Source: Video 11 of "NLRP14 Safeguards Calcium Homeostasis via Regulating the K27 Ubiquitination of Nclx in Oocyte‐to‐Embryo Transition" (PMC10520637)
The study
The authors study maternal proteins stored in mouse eggs, mainly NLRP14 and its partner UHRF1, using knockout females, and test egg quality, mitochondria, calcium and early development.

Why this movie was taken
It shows mouse metaphase-II oocytes lacking maternal UHRF1 (Uhrf1 flox/Δ; Stra8-GFP:Cre, called Uhrf1-sko, recording #2); a separate movie shows controls. The oocytes are activated without sperm (parthenogenetic activation) in calcium-free CZB medium with 10 mM SrCl2. Green should be a cytoplasmic calcium dye, Fluo-4 AM or Fluo-8 AM (the paper does not say which here), brighter when calcium is higher. Time-lapse confocal imaging, one panel, eight oocytes in the first frame. The printed clock, read as h:mm:ss, runs from 0:00:00 to 2:36:03 in the last usable frame. No scale bar. The match to Video 11 rests on the file's caption and the supplement's list; no genotype is printed in the frames.

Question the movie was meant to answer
How does cytoplasmic calcium behave over time in oocytes without maternal UHRF1 during parthenogenetic activation?

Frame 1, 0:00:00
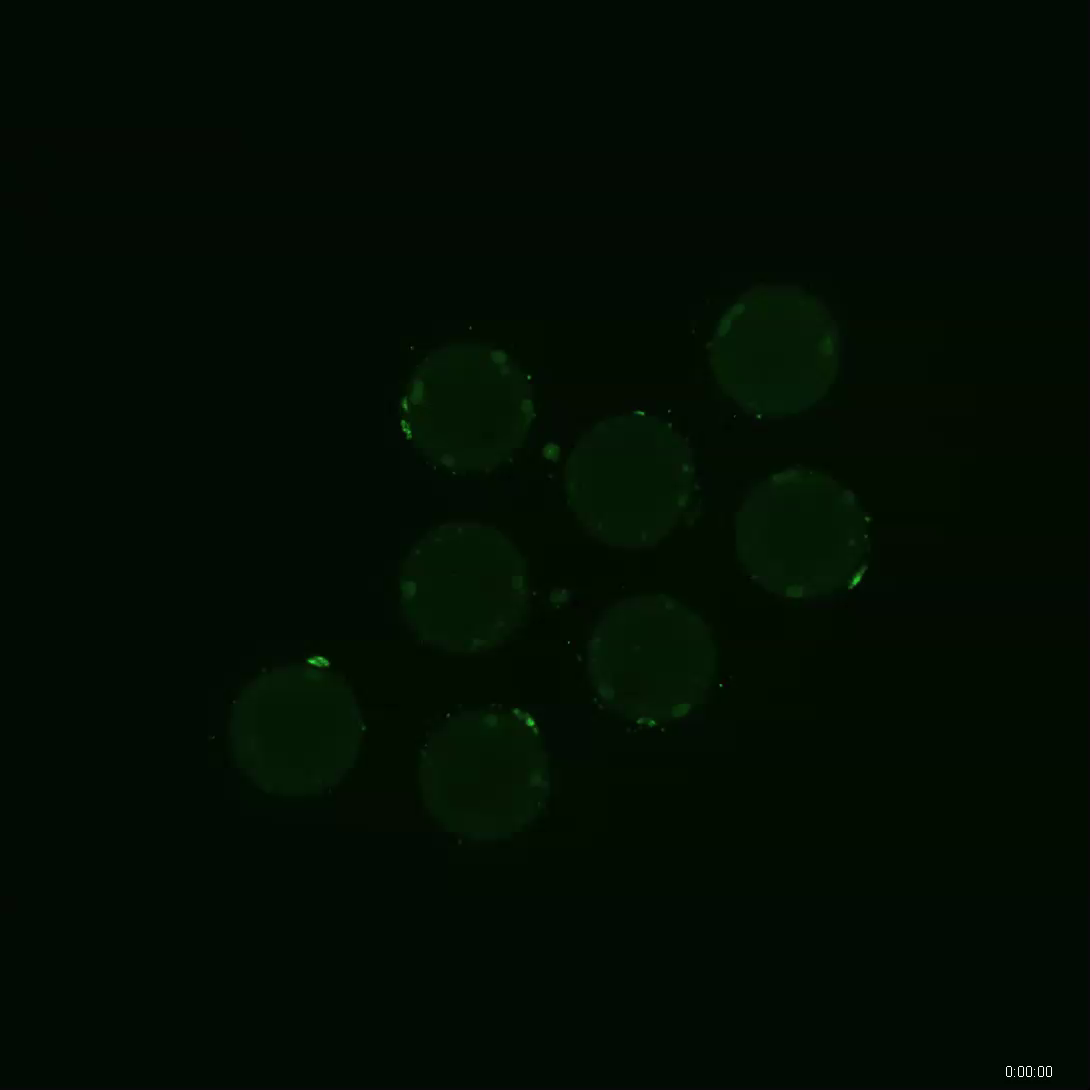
These eight cells should be mouse eggs held at metaphase II, waiting for the calcium signal that normally comes with the sperm. In normal mouse eggs, sperm PLCζ generates IP3, which opens IP3 receptors on the endoplasmic reticulum. SERCA pumps then refill the store, mitochondria supply ATP and take up some of the calcium, and the cycle repeats for hours. Each pulse drives CaMKII, which lets the APC/C destroy cyclin B and release the arrest.

Here strontium replaces the sperm. In other work it enters through plasma membrane channels such as TRPV3 and promotes release through IP3 receptors. With no calcium in the medium, repeated pulses must rely largely on stored calcium and strontium entry; strontium can itself brighten these dyes. The test is whether eggs lacking maternal UHRF1, NLRP14's partner, can start, repeat and end these pulses.

At clock zero all eight eggs are quiet: the dye is uniformly faint across each cytoplasm, and no egg stands out as if caught mid-pulse. Bright patches at the rims stay local and probably reflect dye concentrated in cortical compartments, polar body material or debris on the zona rather than calcium release. One frame cannot give absolute calcium or show whether resting levels are abnormal.

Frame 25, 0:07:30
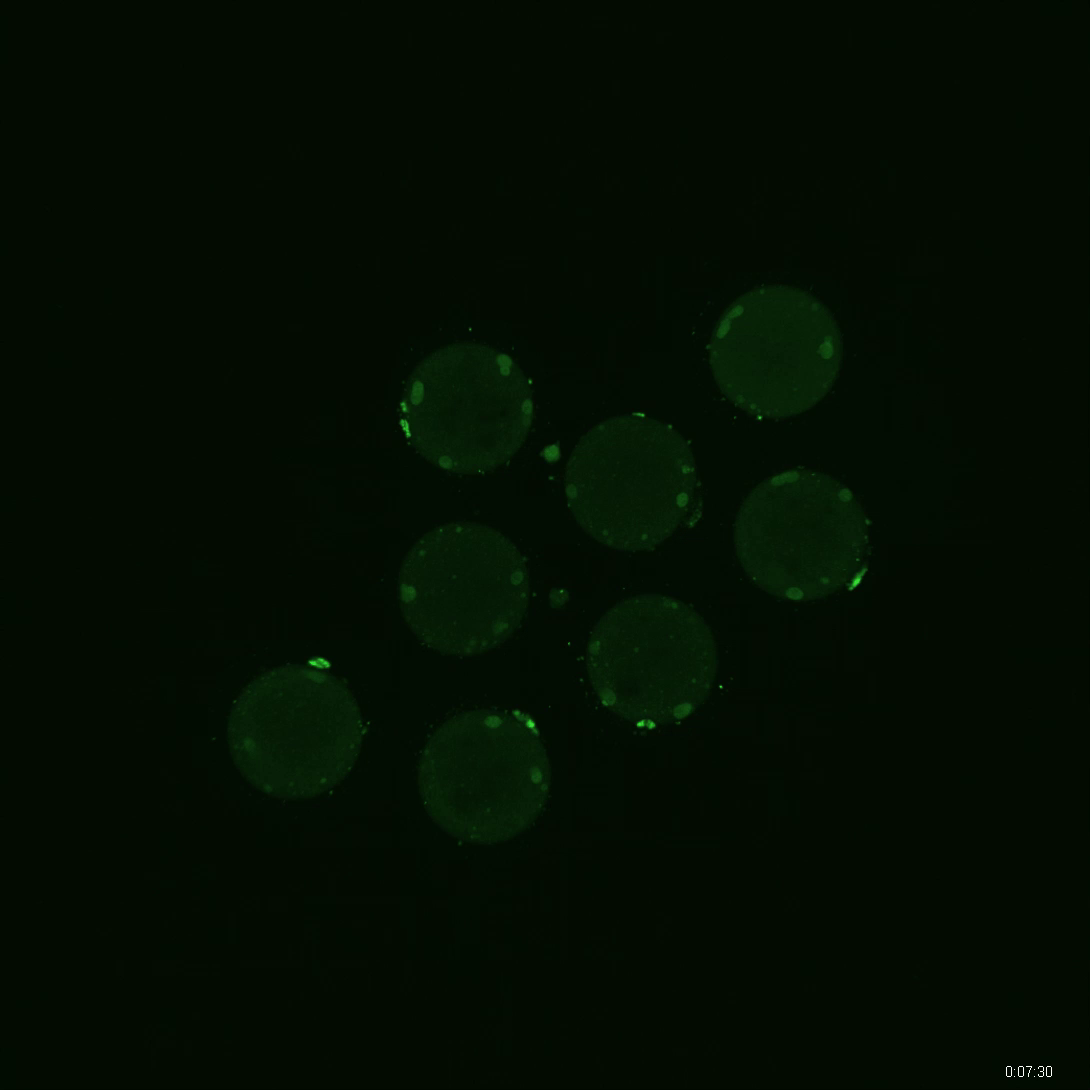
Strontium has not yet set off a full calcium pulse that these frames catch: seven of the eight eggs stay near their starting dye level after 7.5 minutes. The exception is an egg at the edge of the group, whose whole cytoplasm brightens modestly toward the end and is now clearly above its neighbours. That is probably a slow ramp, as strontium enters and sensitises IP3 receptors before regenerative release; strontium binding to the dye could contribute. A pulse just starting would look similar, so later frames must decide.

The delay is not itself evidence of a UHRF1 defect, because normal mouse eggs also often take minutes to respond to strontium, each on its own schedule. The cortical patches hold their positions and do not spread inward, which supports trapped dye over local release. The fine cytoplasmic puncta were probably hidden by compression at the start, so their appearance should not be read as calcium sparks.

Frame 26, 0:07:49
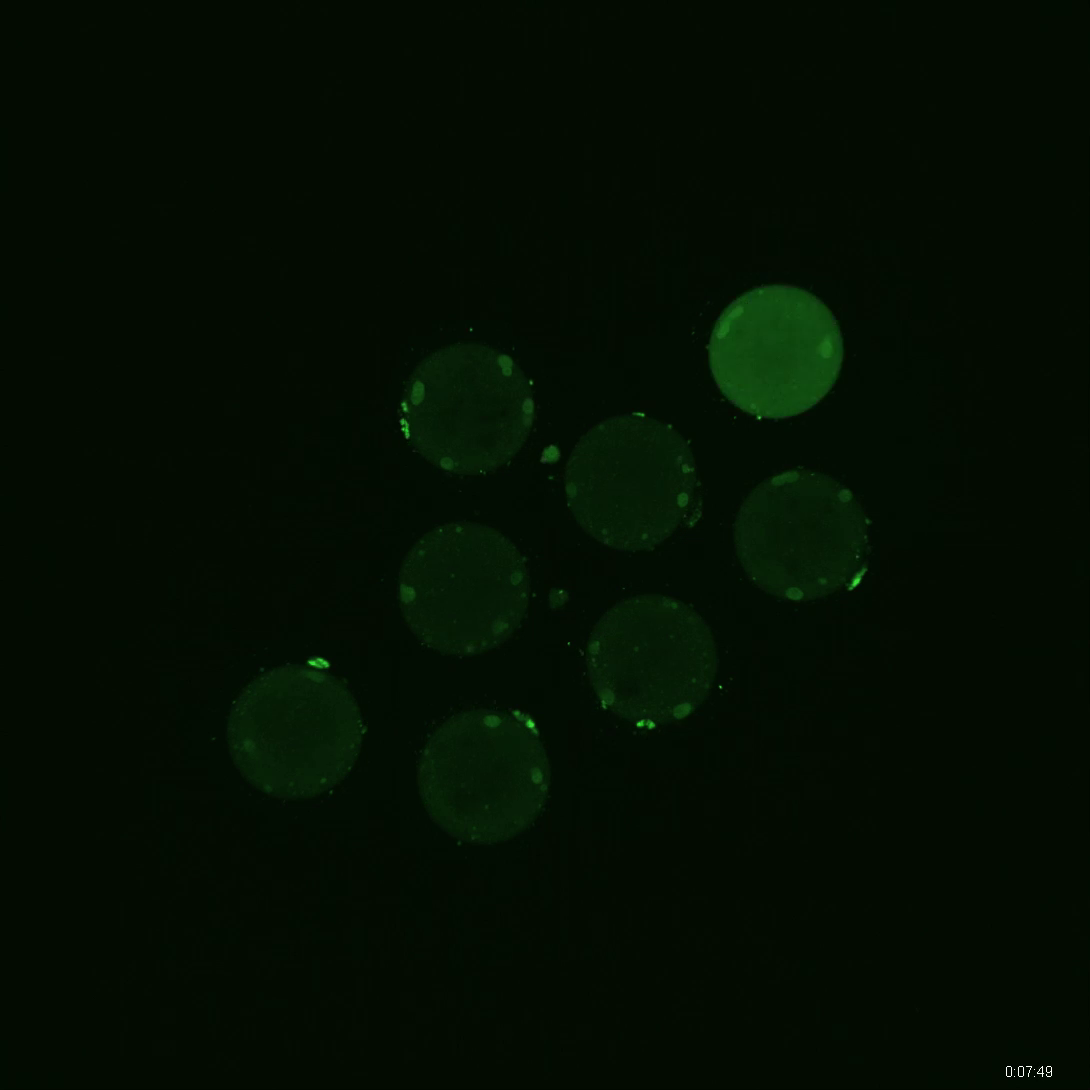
The egg at the edge of the group has fired its first full calcium pulse: in 19 seconds its modest brightening becomes a strong rise across the whole cytoplasm. The earlier drift now reads as the run-up to this release, because strontium entry or dye binding alone would hardly speed up so abruptly. Probably enough IP3 receptors became sensitised for calcium from one to open the next, making release from the endoplasmic reticulum regenerative. With no calcium outside, the stores are the likely main source, with strontium adding to the signal.

The rise is already even from cortex to centre, so no starting point shows; waves in normal mouse eggs cross in seconds, faster than these frames can resolve. The other seven eggs stay at baseline, so each egg keeps its own timing. At least one egg in this UHRF1-deficient group can therefore start a pulse; whether it can end and repeat it remains open.

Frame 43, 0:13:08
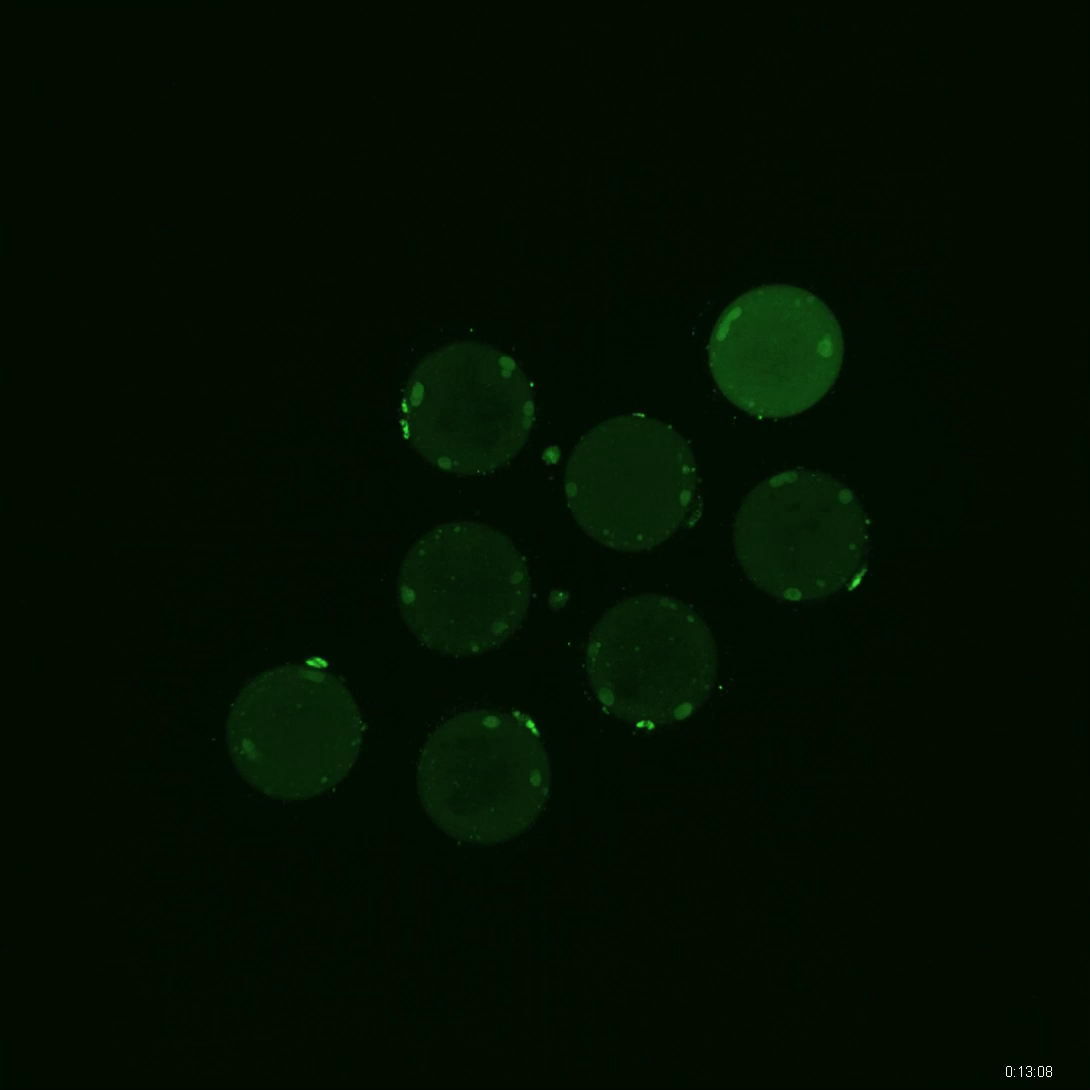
The egg that fired first is holding its pulse as a long plateau: more than five minutes later its whole cytoplasm is only slightly dimmer and still far above its neighbours. After the fast release, removal is only just outpacing supply. IP3 receptors are probably still leaking stored calcium while strontium keeps entering, so SERCA and plasma membrane pumps lower the signal slowly; strontium bound to the dye may also prop it up. Slow clearance from lost UHRF1, for example through weak mitochondrial ATP supply, is possible. However, in normal mouse eggs the first strontium response also often lasts several minutes, so this plateau alone shows no defect.

The other seven eggs have not fired, but several drift gently upward, most clearly the central egg and the one at the far end of the group. This resembles the first egg's run-up, probably strontium loading and sensitising IP3 receptors, though dye binding could give the same slow rise.

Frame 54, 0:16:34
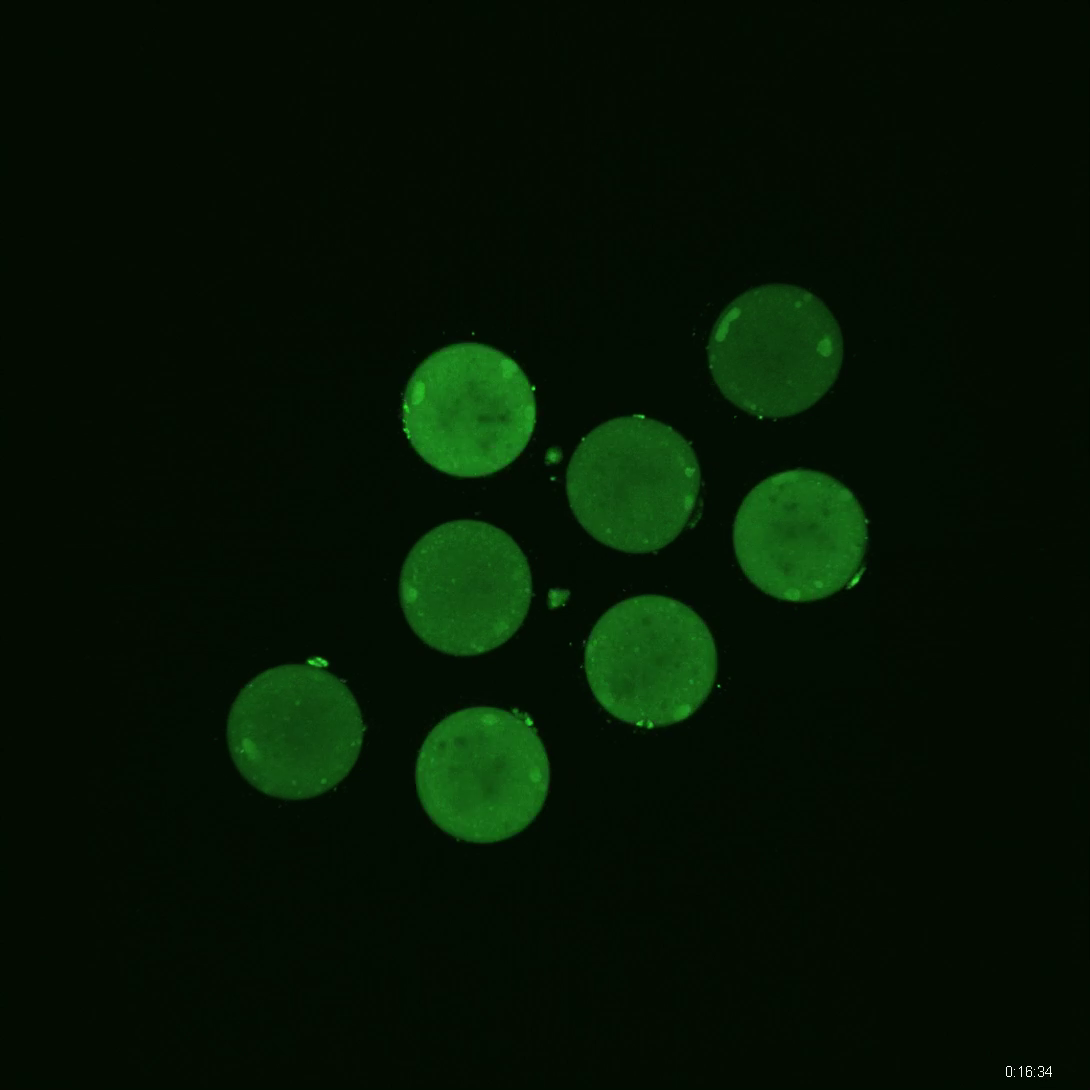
All seven remaining eggs have now fired their first calcium pulse, one after another within about three and a half minutes, so starting release does not require maternal UHRF1 in any of these eight. The central egg goes first, then others within a minute of each other, each brightening throughout its cytoplasm between closely spaced frames. Two eggs that had been drifting upward, the central one and the one at the far end, are among the earlier responders, supporting that drift as a run-up to regenerative release. The eggs do not touch and firing skips between distant ones, so shared strontium loading with slightly different thresholds probably explains the clustering better than signalling between eggs.

Clearance has barely begun: the first egg holds a flat plateau nearly nine minutes after firing, at more than twice its starting level, and the central egg has lost only a few percent from its peak. Supply from IP3 receptors and strontium entry therefore nearly matches pumping. Several later eggs rise in two steps, a fast jump and then a smaller climb, perhaps a second recruitment of store release. Four of these later-firing eggs show dark cytoplasmic patches, probably dye-excluding organelle clusters. Repetition remains untested.

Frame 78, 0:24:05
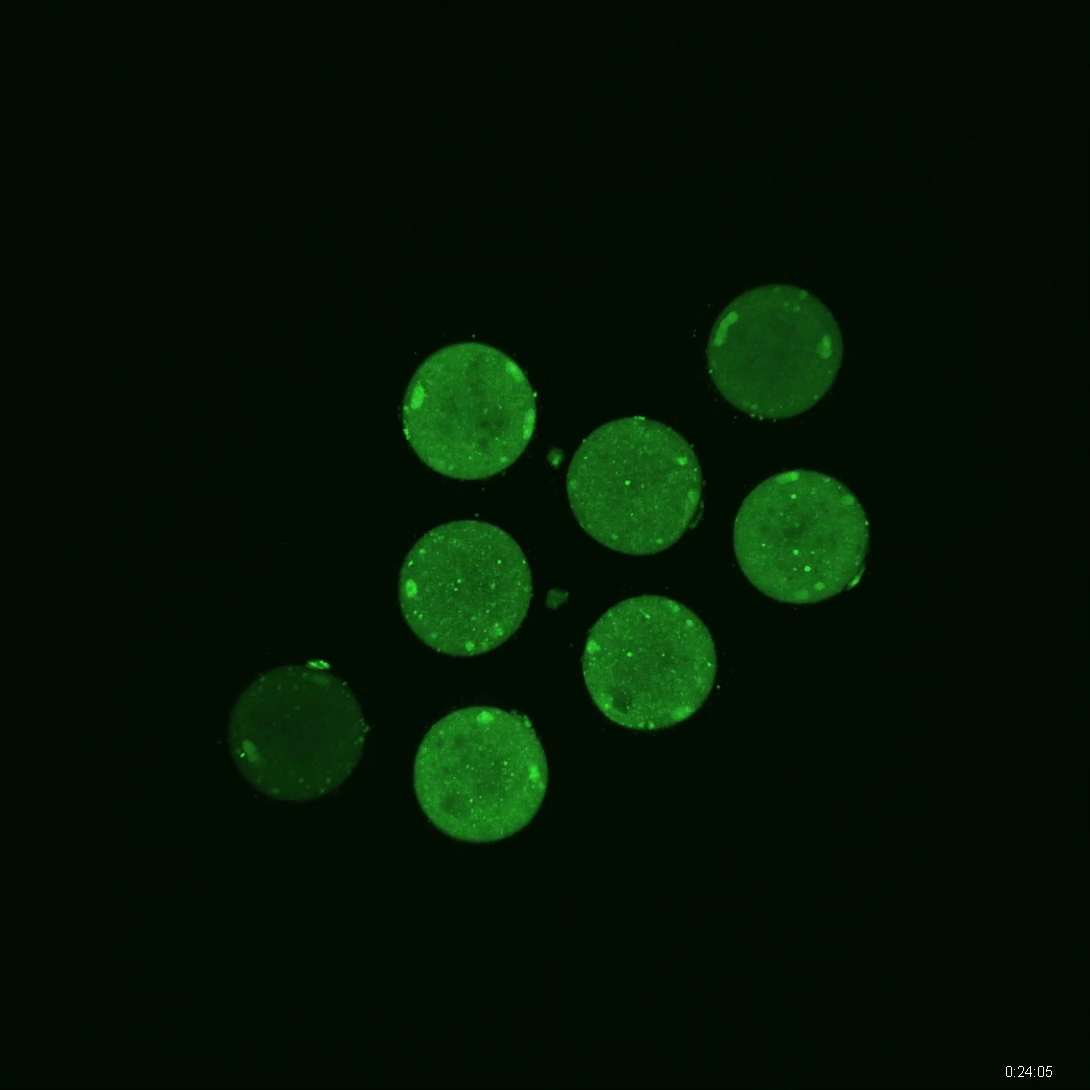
One outlying egg now ends its pulse, so at least one egg lacking maternal UHRF1 can clear this calcium signal. Its cytoplasm dims slowly until about 20 minutes, then falls steeply by 21:35 and settles at a faint, rest-like level. That plateau-then-drop suggests release through IP3 receptors shut down, leaving SERCA and plasma membrane pumps to outpace the remaining leak and strontium entry. The outlying egg at the opposite end stays at an intermediate level without a similar drop.

The six clustered eggs stay elevated, and after about 20 minutes all six drift upward, most clearly the two dimmest, including the central egg, which gains nearly a fifth. None shows a sudden new whole-cytoplasm pulse, so repetition is still unproven. The slow climb could be continued strontium or dye loading, or release that still slightly outpaces clearance, but without controls neither points to a UHRF1 defect.

Bright puncta also build up in these six from about 20 minutes, far less in the two outlying eggs. They are probably dye in organelles or vesicles, perhaps taking up calcium or strontium; they persist rather than flash like sparks, though compression affects how many show.

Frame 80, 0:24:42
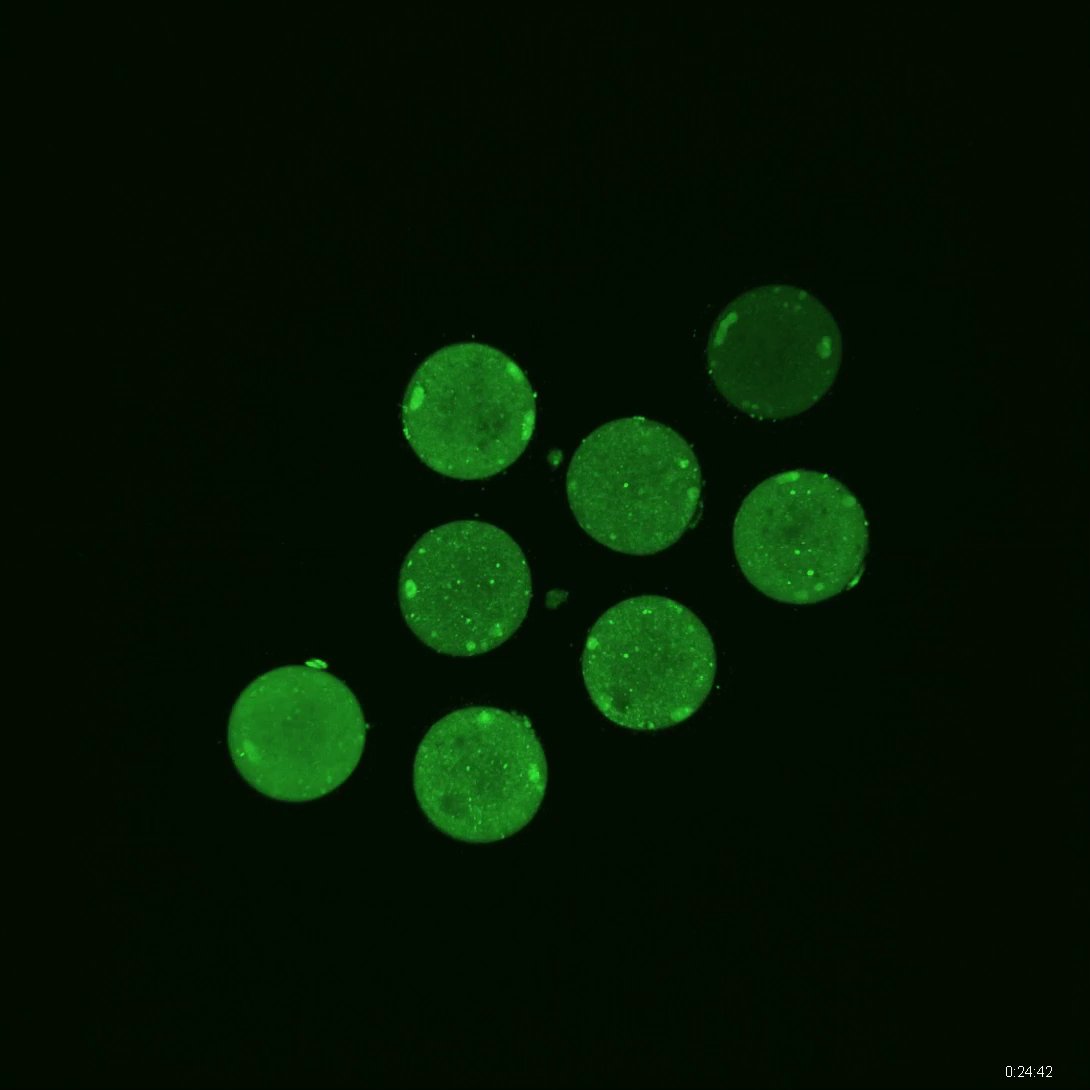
The outlying egg that had returned to rest now fires a second pulse, giving the first clear repetition: an egg lacking maternal UHRF1 can start, end and restart release. Its cytoplasm goes from the dimmest of the eight to among the brightest within 37 seconds, evenly from cortex to centre, which fits regenerative opening of IP3 receptors. It had been at rest for only about three minutes. With no calcium outside, SERCA probably refilled its endoplasmic reticulum with recaptured calcium plus strontium, while the receptors recovered from inhibition.

The outlying egg at the opposite end now drops from its intermediate level to a faint one, so a second egg is clearing its signal, probably as release shuts off and the pumps win.

The six clustered eggs stay elevated without a new pulse. They are also the eggs rich in puncta, so incomplete clearance and organelle loading may be linked, but a difference in dye loading or egg condition could explain both.

